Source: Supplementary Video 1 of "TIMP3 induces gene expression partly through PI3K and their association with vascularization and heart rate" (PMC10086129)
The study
The authors treat cultured neonatal rat ventricular myocytes (NRVMs), isolated from 1-3-day-old Sprague-Dawley rats, with or without recombinant TIMP3 protein (rTIMP3, 100 ng/ml), and study gene expression and possible cardiovascular functions.

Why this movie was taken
It is the representative recording of the control group (no rTIMP3), to be compared with a matching recording of treated cells. Myocytes were serum-deprived for 24 h, then kept with or without rTIMP3 for 48 h before recording on an Olympus IX73 microscope with cellSens software. It is a single-panel transmitted-light view with no fluorescent marker described; the blue-grey tint is not a reporter. The authors counted deflections per minute as contraction rate. Frame interval, real duration and scale are not stated, and many of the file's frames are duplicates.

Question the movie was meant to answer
Do the cultured myocytes contract in the control condition, and if so, how often and where in the field?

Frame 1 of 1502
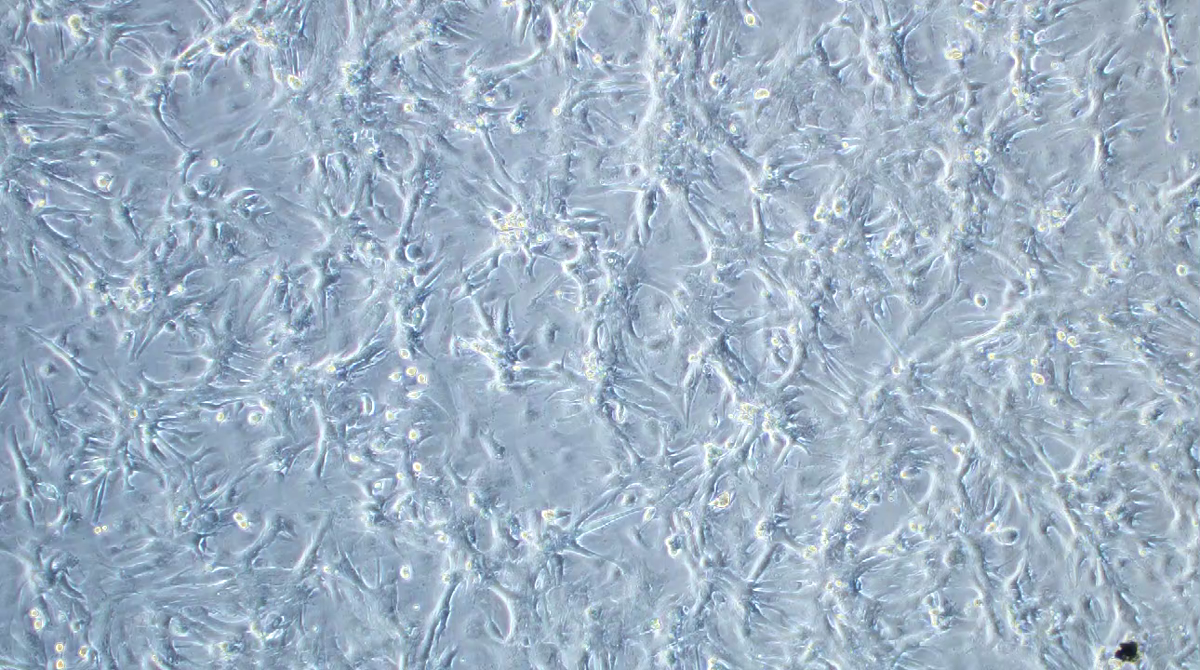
Neonatal rat ventricular myocytes have attached, spread and joined into a branching network: spindle-shaped and star-shaped cells meet in thick clusters, with strands bridging from one cluster to the next. Flatter, thinner areas between the strands probably hold well-spread cells, including some of the cardiac fibroblasts that usually survive these isolations, though nothing here labels cell type. The small, rounded, highly refractile bodies on top are probably dead or loosely attached cells, expected after isolation and 24 h without serum.

In such cultures, immature myocytes can fire spontaneously. Each action potential opens L-type calcium channels, the entering calcium releases more from the sarcoplasmic reticulum, and myosin pulls on actin until SERCA and the sodium-calcium exchanger clear the calcium. Gap junctions pass the depolarisation onward, so well-connected clusters can beat together while poorly connected ones keep their own rhythm or stay silent.

This recording is meant to give the baseline without rTIMP3: whether the cells beat, how often, and whether neighbouring clusters share a rhythm. One still frame shows a well-attached network with many contacts through which force and possibly current could pass, but it cannot say whether any cell is contracted or relaxed. Beating would appear as brief, repeated shortening of strands and clusters that returns to this same arrangement.

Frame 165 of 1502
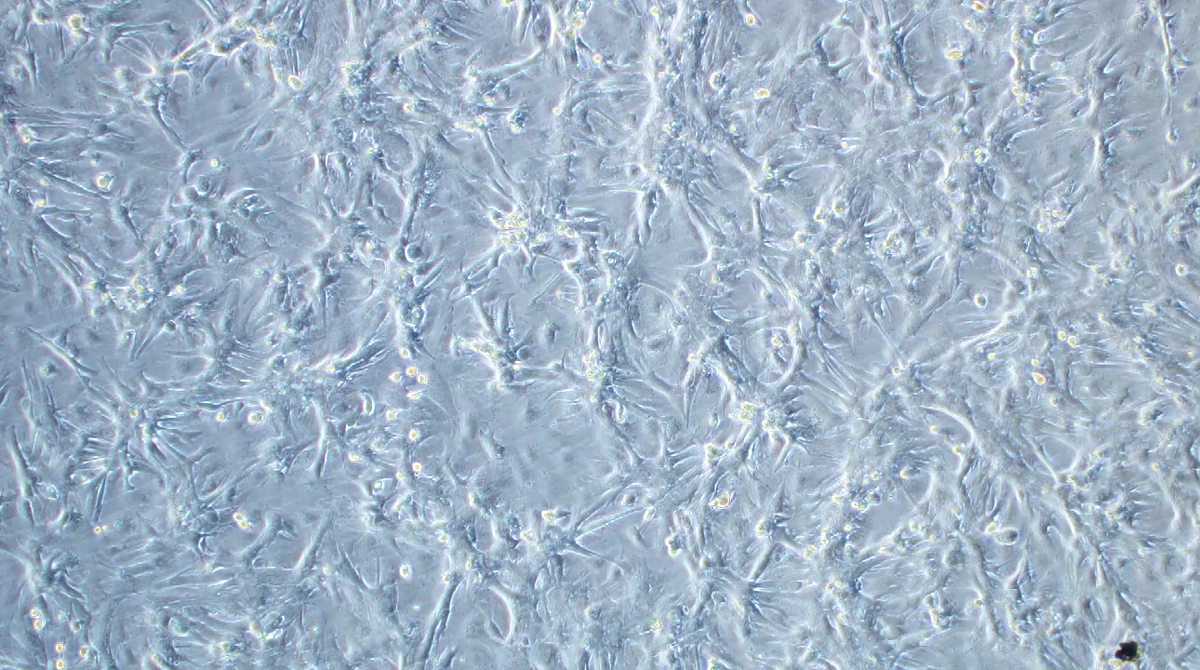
The myocyte network beats spontaneously: the strands and clusters shorten together and relax twice in this interval, with contraction beginning near frames 27 and 76. Each time the joined cells pull inward by only about one to two pixels in a field 1200 pixels wide, reach peak shortening within a few file frames, and are back near their resting arrangement some 20 frames after onset. The flat, cell-poor patches between them barely move, and the field as a whole does not shift, so this is local pulling by cells and not a knocked dish. A third contraction is just starting at the end.

A fast pull with a slower release is the shape of a twitch: calcium switches cross-bridges on quickly, and SERCA and the sodium-calcium exchanger clear it more gradually. Every part of the network moves in the same beat, so the cells are working as one connected sheet. Gap junctions probably carry the depolarisation between clusters, although nothing here reports voltage. Full return after each beat argues against contracture, and no strand detaches.

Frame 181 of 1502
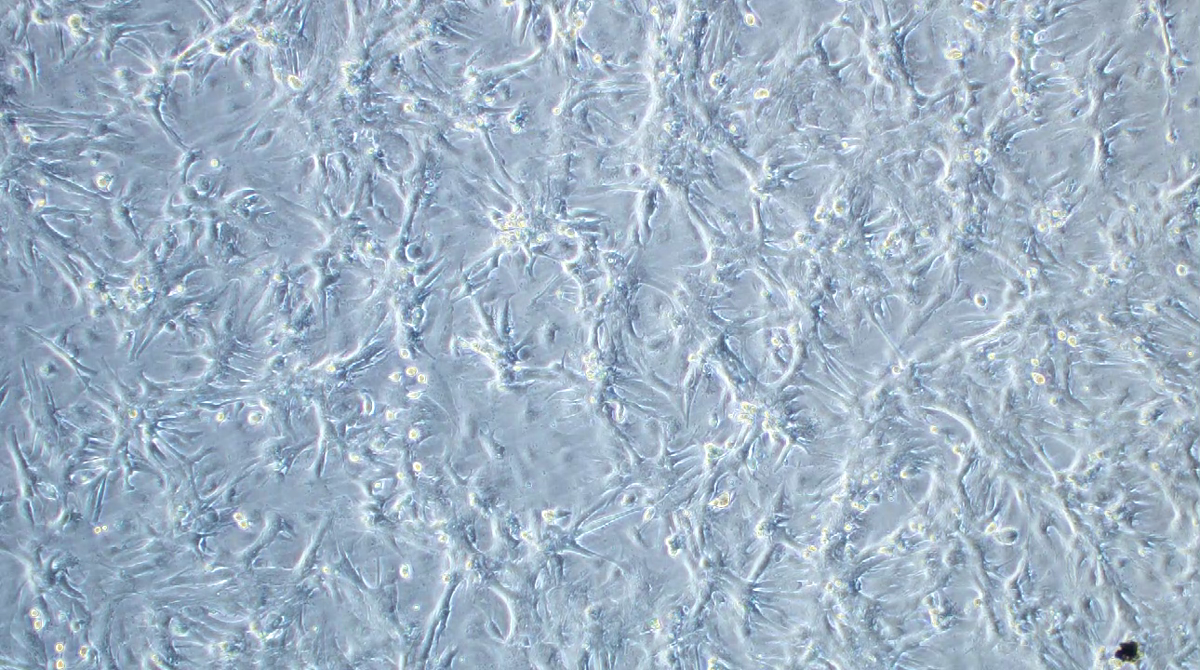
The whole network completes its third contraction and is well into relaxation when the interval ends. Shortening has begun at frame 165, peaks near frame 172, is half released by about frame 178, and at frame 181 only about a quarter of it remains. Clusters and bridging strands in every part of the field follow this course together, while the flat patches between them stay nearly still.

The end of this interval therefore shows release: calcium is probably being pumped back into the sarcoplasmic reticulum and out through the exchanger, cross-bridges are detaching, and stretched adhesions and neighbouring cells draw the strands back to length. The pull repeats the pattern of the first two beats, cell for cell, as expected when one set of contractile cells works against fixed attachments. This beat began about 90 file frames after the second, whereas the second followed the first by about 50, so the pacemaking is not regular.

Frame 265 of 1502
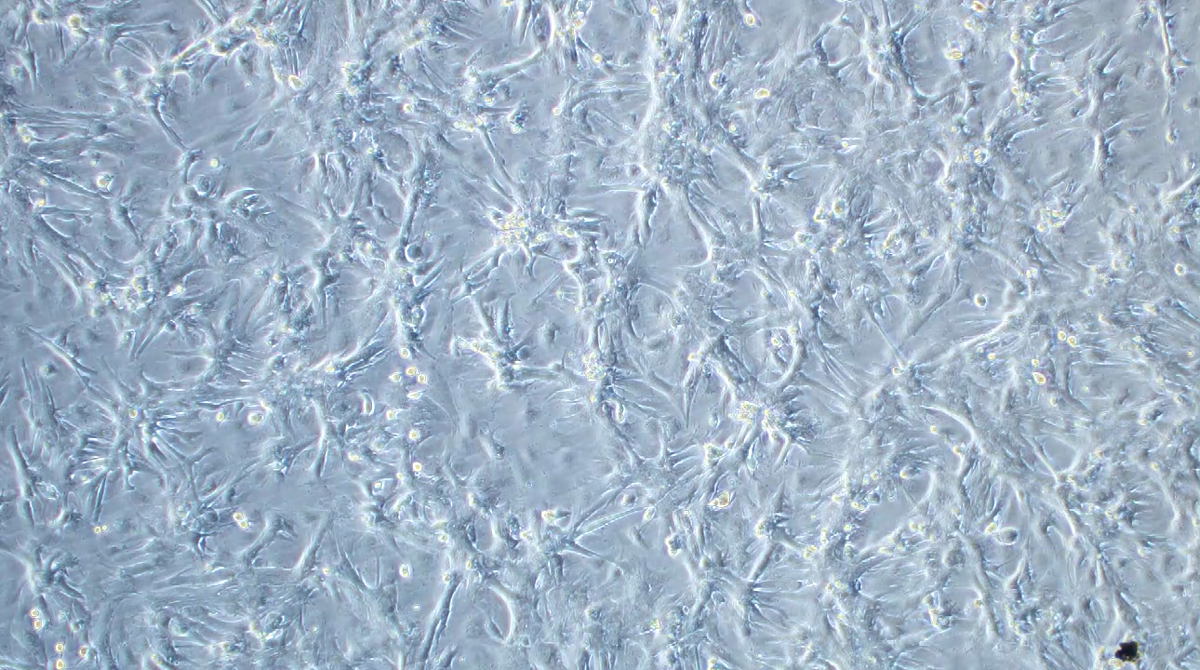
The network finishes relaxing, rests, and begins its fourth contraction at the end of the interval. The last of the shortening fades over the first few tens of frames, then the cells lie still in diastole until about frame 262. By frame 265 the strands and clusters have already made most of their pull, and they do so across the whole field, not in one separate patch.

The release has two parts, a quick return followed by a slow creep to full resting length. Calcium clearance probably sets the first, and elastic recoil of adhesions and compliant neighbours may set the second. The fourth beat starts about 98 file frames after the third, close to the previous interval. Distant clusters start within about three file frames of one another, near the limit of this timing, so neither a leading pacemaker site nor the direction of spread can be read.

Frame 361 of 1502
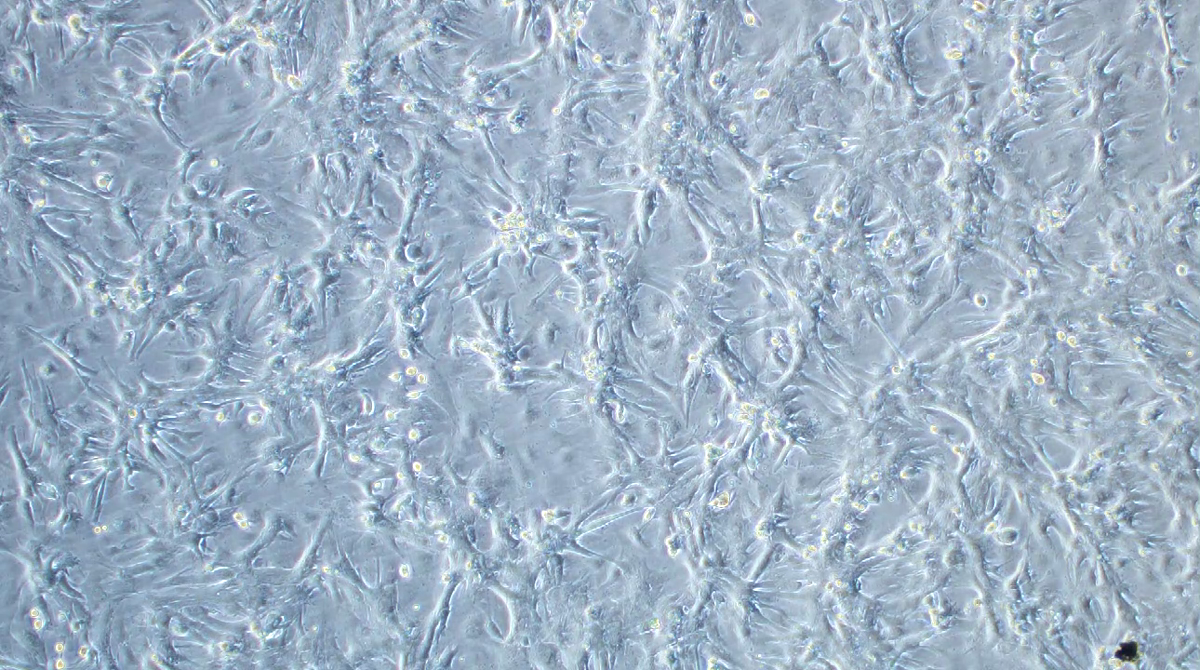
The network completes its fourth contraction and then rests. Shortening peaks near frame 268 across all the strands and clusters, about half is released by frame 274, and most of it is gone by frame 280. The star-shaped clusters and long strands around the central cell-poor patch take part, while the patch itself stays nearly still. From there to frame 361 the cells creep back to full resting length with no further beat.

The return leaves strands and contacts in the arrangement they held before, so the shortening was a completed twitch and not contracture. The rest of about 80 frames is far longer than the twitch, so these myocytes spend most of their time in diastole, with calcium presumably low and few cross-bridges attached. That favours a slow pacemaker over weak or failing contraction, because the beat itself was as strong as those before it.

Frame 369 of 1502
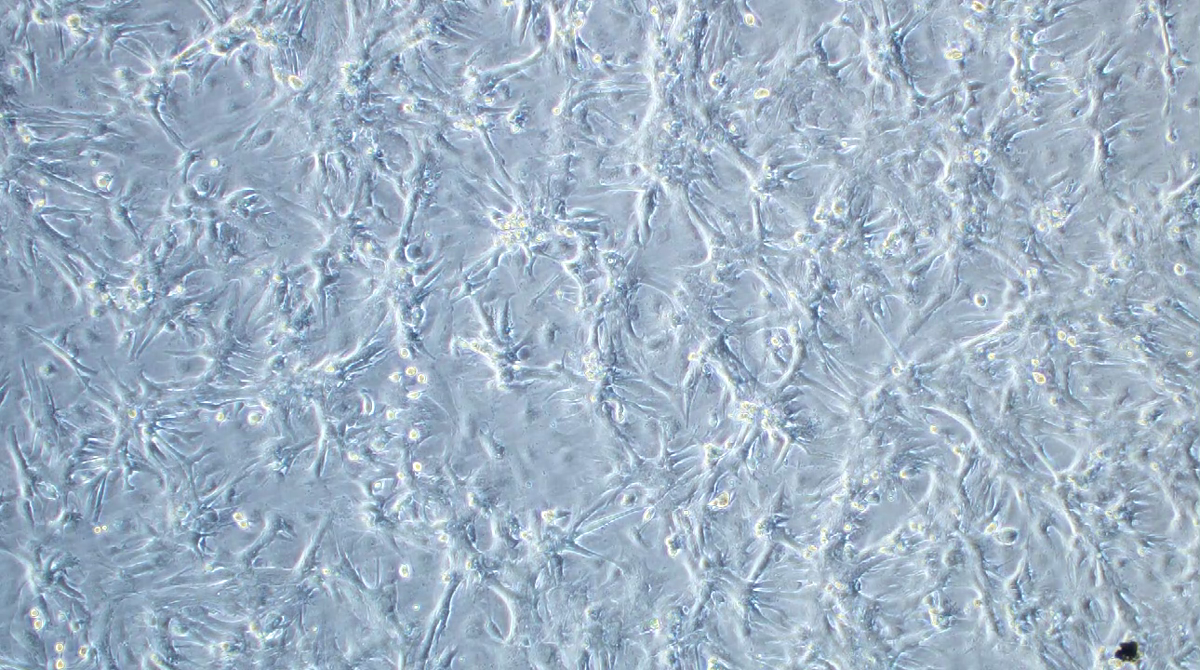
The network makes its fifth contraction during this short interval and is close to peak shortening at the end. The cells are at rest at frame 361; a third of the pull is present by frame 364, about three quarters by frame 367, and nearly all of it by frame 369. Clusters and strands throughout the field shorten in step, each toward its own neighbours, and the flat patches between them hardly move.

This is systole caught as it develops: calcium has presumably risen and cross-bridges are forming faster than they let go. The simultaneous rise in well-separated clusters fits electrical coupling, because pulling passed along from one cluster would fade with distance and around fixed attachments. The beat begins about 102 file frames after the fourth, again near the longer spacing.

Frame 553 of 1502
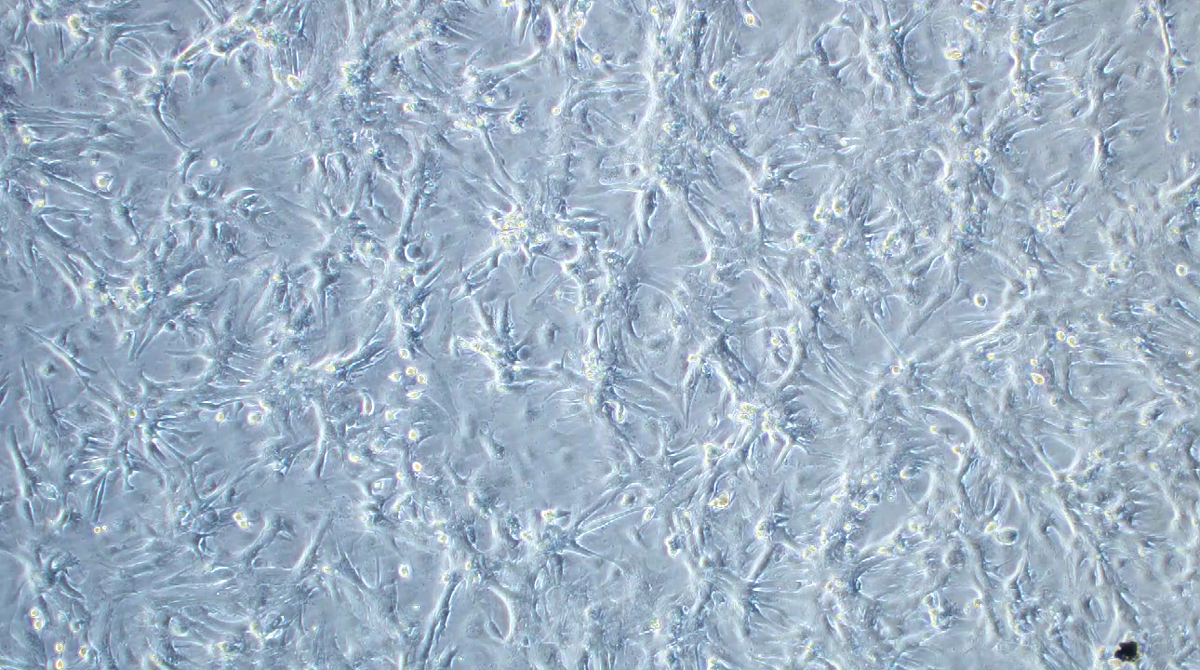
The network relaxes from its fifth contraction, rests, makes a complete sixth contraction, and is back at rest when the interval ends. The fifth beat is largely released within about ten frames of its peak. The sixth starts near frame 450, peaks near frame 454 and is mostly over by frame 466, again in all strands and clusters at once. At frame 553 the cells lie at their resting lengths, with no shortening under way.

The sixth contraction matches the others in strength and in which cells pull where, so each beat probably recruits the same myocytes through the same contacts. It follows the fifth by about 85 file frames. The long quiet stretch after it is ordinary diastole: the next depolarisation has not arrived, and nothing suggests that the cells have fallen silent or that calcium stays high.

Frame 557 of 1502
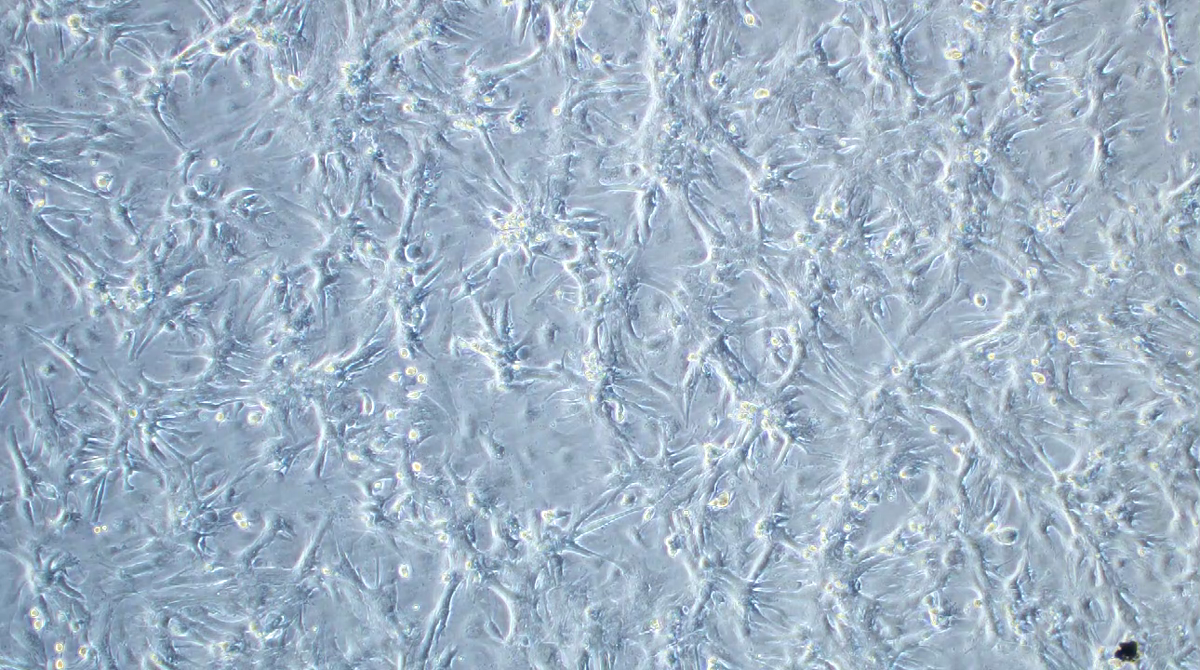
The whole network begins its seventh contraction within these few file frames. The cells are at their resting lengths at frame 553, and by frames 556 to 557 the strands and clusters have made most of their pull. Shortening appears in every part of the field, and the flat cell-poor areas stay nearly still, which argues against movement of the dish.

So steep a rise fits synchronous excitation: an action potential probably crosses the coupled cells faster than these frames can follow, calcium enters and is released from the sarcoplasmic reticulum, and cross-bridges engage almost together. Migration or spreading would take far longer, and a simple focus change would not draw each strand toward its own attachments. The beat comes about 105 file frames after the sixth, the longest spacing so far.

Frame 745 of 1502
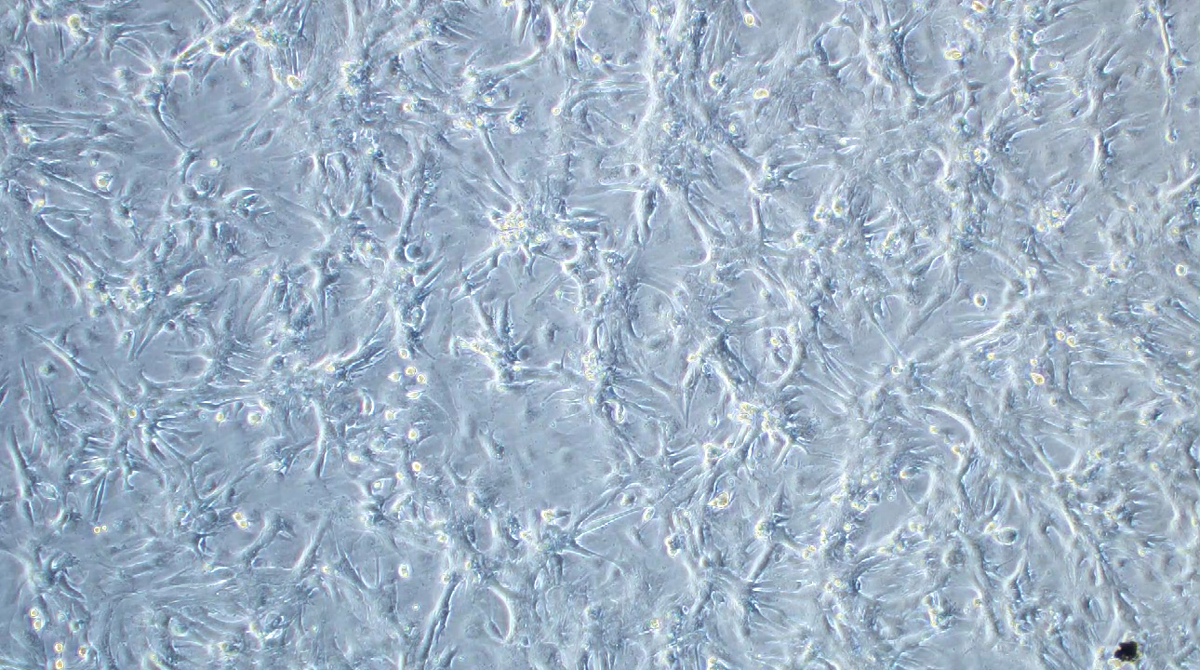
The network completes its seventh contraction and makes two more, the eighth and ninth, before returning almost to rest. The seventh peaks near frame 562 and is mostly released by about frame 570. The eighth and ninth begin near frames 634 and 713 and peak five to seven frames later, each followed by the same quick release and slow creep back. At frame 745 only a trace of shortening remains and no new pull has begun.

Both new beats involve all the strands and clusters and are as strong as earlier ones, so force is steady from beat to beat. Their spacing, about 79 file frames each, is shorter than the hundred or so before them, so the pacemaker has sped up modestly. Whether one site drives the sheet throughout or the lead passes between sites cannot be told from movement alone.

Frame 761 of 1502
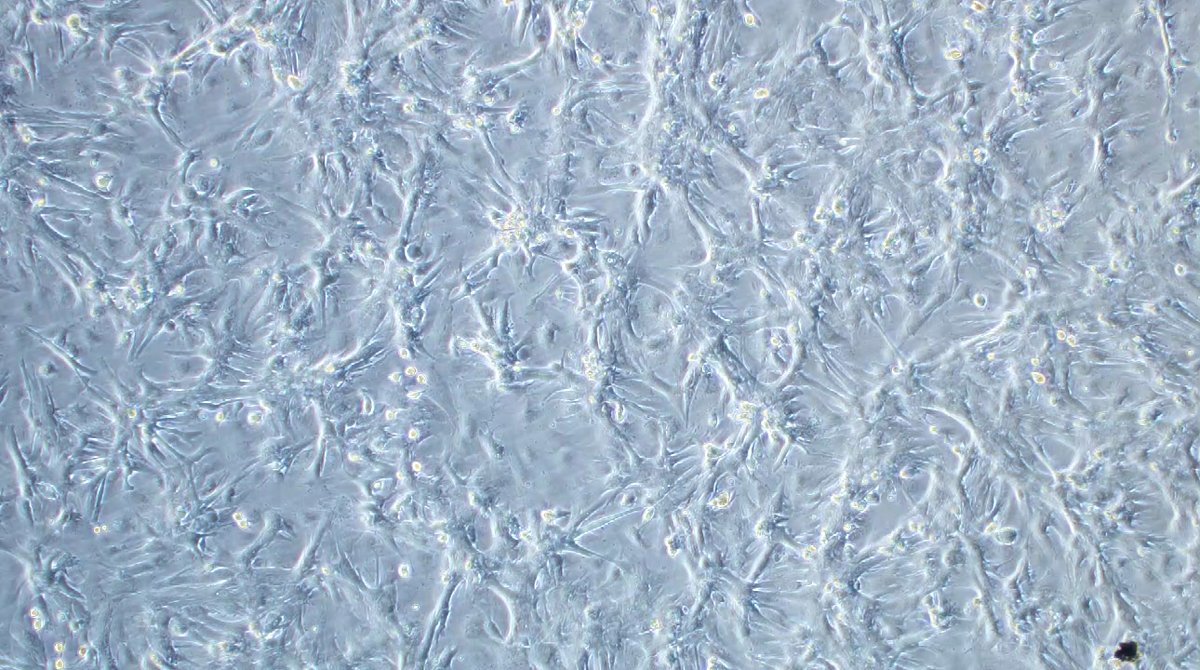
The network makes an early tenth contraction and is about half relaxed when the interval ends. The pull begins near frame 748, peaks near frame 754 and is half released by frame 760. All strands and clusters take part, just as in the earlier beats, and the flat patches between them stay nearly still.

This beat comes only about 36 file frames after the ninth, less than half the usual spacing, so it is premature for this culture. The cells had only just regained their resting lengths, yet the shortening is as large as before. The membrane had therefore recovered enough to fire, and enough releasable calcium had probably been reloaded into the sarcoplasmic reticulum for a full twitch. An extra discharge of the usual pacemaker site or one impulse from a second site would look the same here.

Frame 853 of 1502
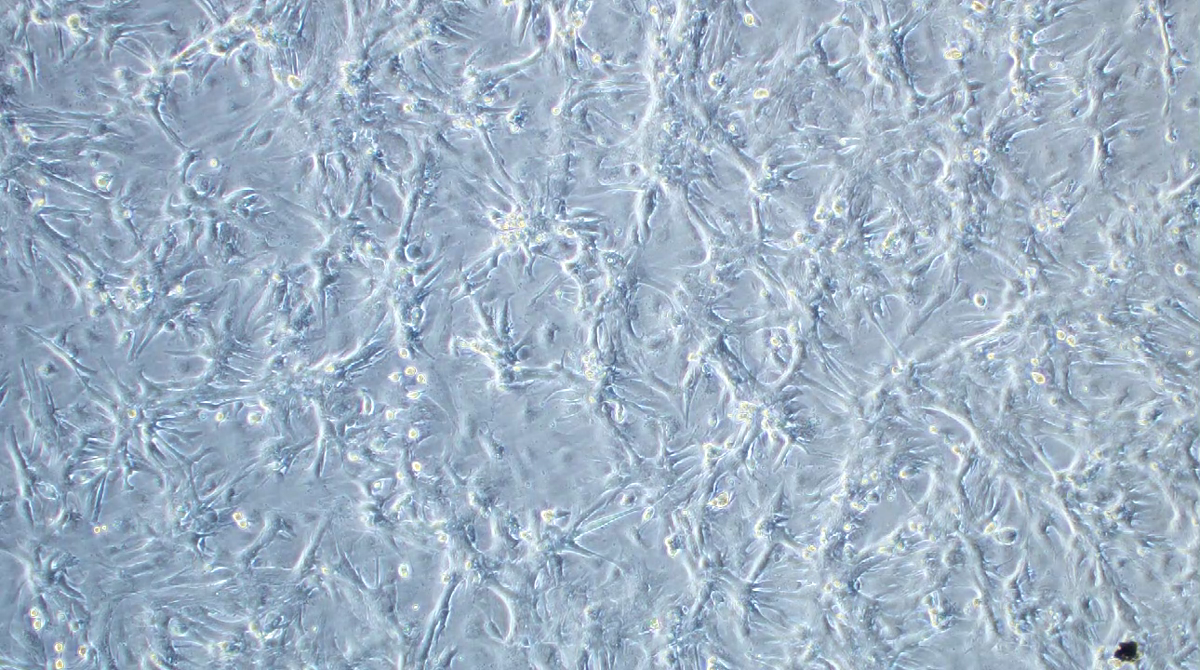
The network relaxes from its premature beat, rests, then makes its eleventh contraction and is partly relaxed at the end. The cells are close to resting length by about frame 770 and stay there until the pull begins near frame 843. Shortening peaks near frames 847 to 850 and only a little over half of it remains at frame 853. The movement runs through strands and clusters across the whole field.

The pause after the early beat is about 94 file frames, similar to many of the ordinary ones, so one extra discharge did not silence or greatly delay the pacemaker. The twitch is also no weaker, as expected if calcium stores were replenished during the rest. At the end of the interval the cells are letting go, probably as calcium is cleared and cross-bridges detach.

